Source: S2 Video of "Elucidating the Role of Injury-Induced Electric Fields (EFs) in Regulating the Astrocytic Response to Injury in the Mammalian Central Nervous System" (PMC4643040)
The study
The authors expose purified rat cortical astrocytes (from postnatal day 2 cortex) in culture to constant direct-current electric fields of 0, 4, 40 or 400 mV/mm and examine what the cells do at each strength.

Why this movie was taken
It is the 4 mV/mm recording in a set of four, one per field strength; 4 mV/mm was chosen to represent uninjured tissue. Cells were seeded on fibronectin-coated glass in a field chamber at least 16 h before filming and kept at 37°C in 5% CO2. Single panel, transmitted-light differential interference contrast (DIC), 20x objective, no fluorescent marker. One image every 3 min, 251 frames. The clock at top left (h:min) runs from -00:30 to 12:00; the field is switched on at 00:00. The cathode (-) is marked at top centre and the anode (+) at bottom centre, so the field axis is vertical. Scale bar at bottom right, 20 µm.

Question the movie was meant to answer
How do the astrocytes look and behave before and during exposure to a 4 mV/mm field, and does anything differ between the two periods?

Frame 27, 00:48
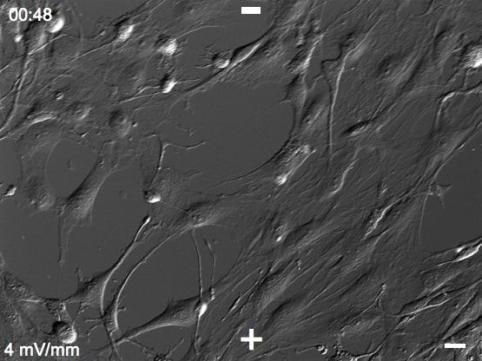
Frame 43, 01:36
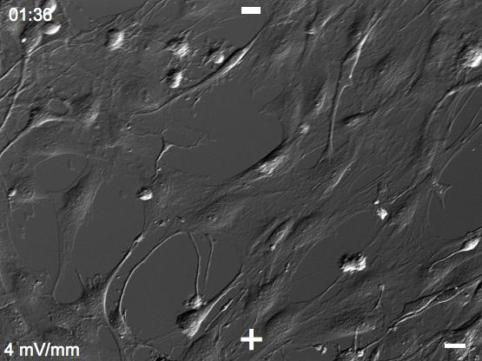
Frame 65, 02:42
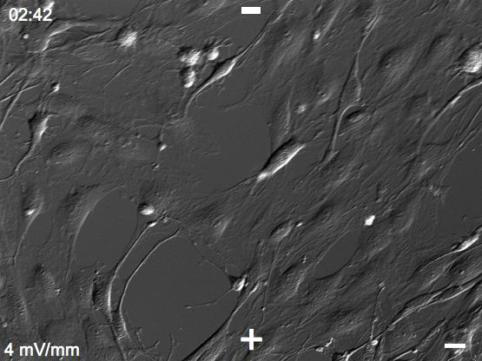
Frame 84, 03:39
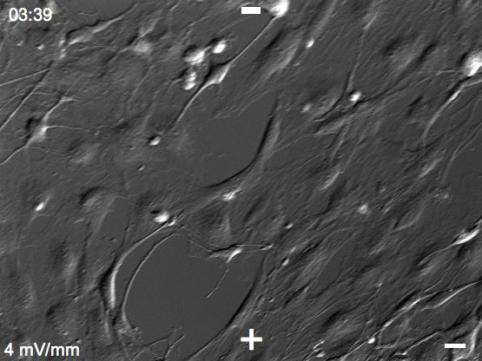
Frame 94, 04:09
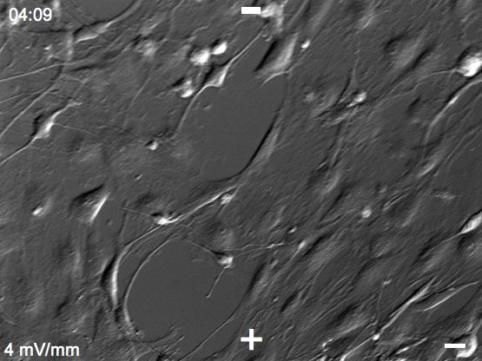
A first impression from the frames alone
A process with no obvious soma seems to condense into a small body that stays in place and keeps processes for over 9 h. At 00:48-01:15 this is a thin branched process reaching up from a compact cell, with no obvious soma at the branch point. The branch point becomes a small triangle by 01:36-02:21. By 02:42 it is a compact bright bulb, the link to the lower cell is reduced to beads, and that cell stays as a separate body. A bulb of the same small size, about 10 um or less, can be followed at nearly the same spot to 12:00 with long thin processes on it (clear at 05:33-07:42), creeping slightly toward the anode. The notes describe the late bulb but not this origin. It could be a severed piece of cytoplasm that reseals and survives as an anucleate fragment. It could also be a very thin small glial cell or microglia whose soma was hidden, or a soma that slid in along the process. Anucleate fragments of some cell types are known to move; the fragment reading here is inference, and identity between sheets is by position only.

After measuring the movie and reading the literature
Thin cell process condenses into lasting small body
In one culture of rat astrocytes, one thin branched process with no visible cell body drew itself together into a bead about 7 µm wide that lasted more than nine hours, but the film cannot show whether it was a free fragment without a nucleus, a swelling attached to another cell, or a very small cell.

Whether the body has a nucleus, whether it is sealed off from its neighbours and whether it is alive cannot be tested here: the film is unlabelled DIC. What follows concerns one object in one movie.

The first reader's sequence holds up. A thin Y-shaped process, present from the first frame, rises from a compact cell across bare glass. Around 02:00-02:40 its shaft thins to one bead, its side branches shorten, and the branch point passes from triangle to compact bulb. No cell body slides in, in 32 of 32 consecutive frames. A rough optical mass test agrees: about 8,900-10,100 units in the process shortly before and 7,300-7,400 in the bulb after, against 18,000-23,000 for the compact cell. Earlier readings of the process were lower, 5,600-8,500, so conservation is approximate. The test would miss a small nucleus already inside the process.

The bulb, about 6-7 µm wide at half maximum, keeps its core size for five hours and can be followed to 12:00. It is not fixed: it ends about 21 µm nearer the anode and 18 µm to the right. One object says nothing about the field.

Two measurements count against the fragment reading. First, the bulb is not unusually small: it ranks fifth of 26, third of 32 and fifth of 26 detected bright bodies in three frames. Second, it does not stay alone. Short threads reach a neighbouring cell's process from about 03:48, that process tip abuts the bulb at about 05:00-05:24, and a thread is then drawn out between them. An upper branch was also still joined during condensation. A retraction bulb or varicosity attached to another cell is therefore the plainest reading (about 48%); a tiny cell with a slender soma in the thickened shaft is next (about 30%); a resealed anucleate fragment is less likely (about 18%). The contact could be adhesion only, and the unchanged core size after it is a point for independence.

The formation step has one partial counterpart among three other movies: at 400 mV/mm a soma-less process gathers into moving droplets, lost within about four hours. Long persistence was found in none of three, but those were searched only in part.

The paper passages and Figs 3-9 and S2 Fig do not report it. The nearest paper opened shows that enucleated mammalian cells remain functional. A spontaneous, long-lived glial process fragment would be the new part, and it is inferred, not shown. Live nuclear and membrane dyes would settle it.

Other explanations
(1) Severed, resealed anucleate fragment: about 18%. For: visible break from the compact cell, no soma seen, half-maximum width below most nuclei in Fig 3D (roughly 8-15 µm by eye). Against or untested: separation from the upper and left branches is not shown; close contact with another cell's process follows; no nuclear label; 2-4 other bodies per frame are as small or smaller, so size does not single it out, and its full footprint could hold a small nucleus.
(2) Very small nucleated glial or contaminant cell with a slender soma inside the shaft: about 30%. For: shaft thickened about 3-4 px by eye over about 20 px in frames 27-55; triangle and threads resemble a small glial cell; mass conservation cannot exclude it. Against: no nuclear bulge seen on bare glass; core mass under half of the compact cell's.
(3) Soma sliding in: under 2% (0 in 32 frames).
(4) Tracking switch making the late body a different object: about 5%, mostly after frame 226.
(5) Focus or splice artefact: under 2%.
A field effect cannot be judged from one object.

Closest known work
Nearest opened: PMC7500557 (passages): REF52 and HT1080 cytoplasts from mass enucleation keep their mechanics, and it cites normal polarity and 1D/2D migration of enucleated cells. Same: mammalian cytoplasm can function without a nucleus. Differs: induced, whole cytoplasts, not glia. What would be new, if the fragment reading were shown, is a spontaneous, process-derived, roughly 7 µm glial fragment lasting 9 h.
PMC12341899 (passages): enucleated Amoeba migrate, including in an electric field; different organism.
PMC4024314 (passages): astrocyte process movement and membrane blebs in time-lapse; not condensation of a process.
PMC4552846 (abstract only): cut anucleate Dictyostelium and leukocyte fragments bleb.
PMC6197099 (abstract only): clasmatodendrosis, processes disintegrating in damaged astrocytes; here the bead persists.
Established knowledge: pearling and retraction bulbs are common in retracting processes. Title/abstract searches found no matching long-lived astrocyte fragment, which is weak evidence of absence.

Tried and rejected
Incoming soma: 0 in 32 frames. Splice/drift: none relevant. Small size as proof of no nucleus: rejected, since other detected bodies are as small (some are granules or process swellings, and none has a nuclear label). Several comparison seeds in a check missed their cells, so the comparison was redone by automatic detection, which weakened the size argument. Count of small bodies across movies (5-36 per frame) mixes granules and debris and is not a rate. Late mass after about frame 195 rejected for merging. S4 teardrop at upper right rejected as a repeat: present from frame 1, larger, probably a whole cell; a small S4 bead was lost at about frame 85.

